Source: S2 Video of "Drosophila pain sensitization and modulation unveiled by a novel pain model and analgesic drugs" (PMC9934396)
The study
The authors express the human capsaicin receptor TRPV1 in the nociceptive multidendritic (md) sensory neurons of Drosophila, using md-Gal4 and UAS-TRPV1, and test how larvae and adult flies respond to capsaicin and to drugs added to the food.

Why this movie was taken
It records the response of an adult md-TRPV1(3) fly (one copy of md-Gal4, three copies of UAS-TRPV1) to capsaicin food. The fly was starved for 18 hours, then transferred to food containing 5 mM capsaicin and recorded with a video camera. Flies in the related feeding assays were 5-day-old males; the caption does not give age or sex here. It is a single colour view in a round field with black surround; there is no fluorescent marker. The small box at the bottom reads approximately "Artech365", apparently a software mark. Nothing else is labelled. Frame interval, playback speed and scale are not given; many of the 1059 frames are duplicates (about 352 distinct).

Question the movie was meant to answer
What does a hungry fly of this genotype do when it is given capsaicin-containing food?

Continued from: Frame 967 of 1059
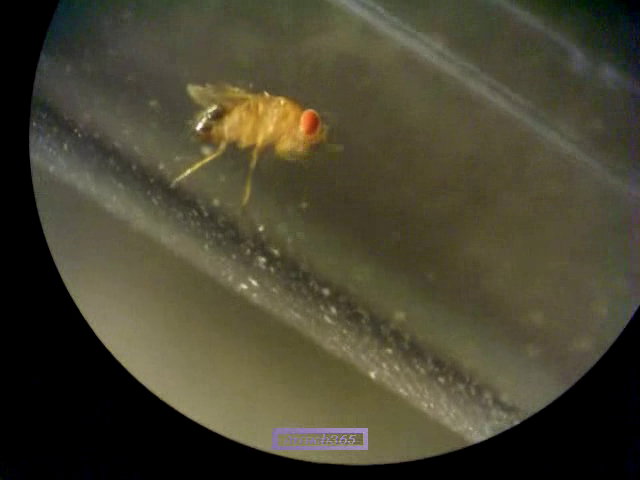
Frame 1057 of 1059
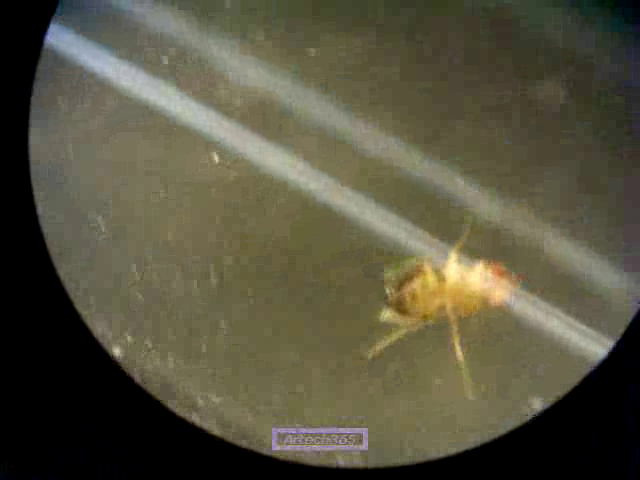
The fly stops grooming and walks off headfirst, so the long pause was a reversible switch in behaviour rather than a loss of locomotor drive. The proboscis stays withdrawn; the forelegs stretch ahead at frames 982 and 997, then by 1012 the fly plants them toward the wall and turns its body. By 1027 it has advanced more than a body length while the wall specks hold still, with a hind leg trailing as in a push-off. The view then moves, but the fly has clearly reached the bright lines, and at 1057 it shows its underside with its legs spread on both sides, a gripping stance.

Leg motor circuits and balance therefore still work. Whatever drove grooming has faded or been overridden; hunger-driven searching or renewed TRPV1-driven nociceptor firing could each have prompted the walk. Over the clip, this starved fly walks with its proboscis out, stops, cleans the extended proboscis at length and walks again, without recognisable feeding or collapse. That fits irritated mouthparts and aversion to capsaicin, but without visible food contact or a control fly it does not demonstrate either.

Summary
In this fly, md-Gal4 should make multidendritic sensory neurons produce human TRPV1, a cation channel that capsaicin opens. Food containing capsaicin could therefore excite nociceptive neurons just as starvation raises feeding drive. The neurons are unmarked, so behaviour is the only readout. No time scale is given, so times are frame numbers.

A tan body, probably the fly, moved along the tube toward its bright end at frames 3–25. The fly was very probably walking at that end at 117–126, paused around 173–179, then left it by 199–205. It was out of view or unrecognisable at 212–281. From about 320 it was clearly an adult, probably male, gripping the wall. It extended its proboscis at 345–369, withdrew it, and walked headfirst with it out again at 413–459. From about 529 it stayed in place. It then extended the proboscis repeatedly (577–613, 645–655, several times at 709–783, 845–869, 919–953) while the forelegs worked along it, with head sweeps and probable foreleg rubbing between. By 1027 it had walked on, and it gripped the wall at 1057. Leg control and balance appeared intact, although TRPV1 activation was never shown directly.

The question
Partly. In the visible stretches, this starved fly walks, probes with its proboscis, stops, cleans the extended proboscis and head with its forelegs at length, and walks again. Feeding is not recognisable: during the long bouts the proboscis meets only the fly's own legs, and in the earlier ones any contact with the wall or a residue cannot be seen. It does not visibly collapse or become paralysed.

Long mouthpart cleaning in a fly starved for 18 hours fits something irritating on the mouthparts and avoidance of capsaicin food. But food and contact with it were never identified, the fly was unseen for part of the clip, and no control fly is shown. Wild-type flies have themselves been reported to avoid capsaicin, dependent on the painless gene [PMC7305228], so the movie cannot show that TRPV1 caused what the fly did.

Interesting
1. Repeated cleaning of the extended proboscis (frames 577–953). I am confident of the extension and of the forelegs working on it, but not of the cause. Capsaicin on the mouthparts might excite TRPV1-expressing cells or the fly's own irritant sensors. Adult multidendritic neurons have been mapped in the abdomen [PMC2762467], so whether md-Gal4 labels cells near the mouthparts matters. Map it with GFP, and score proboscis cleaning in md-TRPV1, Gal4-only and UAS-only flies on capsaicin and vehicle food.

2. Proboscis extension without leg contact, partly while walking (frames 345–369 and 413–459). Hunger-driven sampling of the wall is the simplest reading; taste of a residue is possible. I am confident of the extension, not of its trigger. Film from the side to see tip contact, and add dye to the food to measure intake.

3. Coordinated walking resumes after the long pause (frames 1003–1057). Any nociceptor firing may redirect behaviour without disabling motor circuits, or too little capsaicin may have reached the neurons. I am confident of the walking, not of either explanation. Image calcium in the neurons while dosing the fly.

4. The fly very probably leaves the bright end after a pause (frames 173–205). This could be aversion after contact, but ordinary searching is as likely and my confidence is low. Film flies with food in a fixed position and compare departures from capsaicin and vehicle food across genotypes.

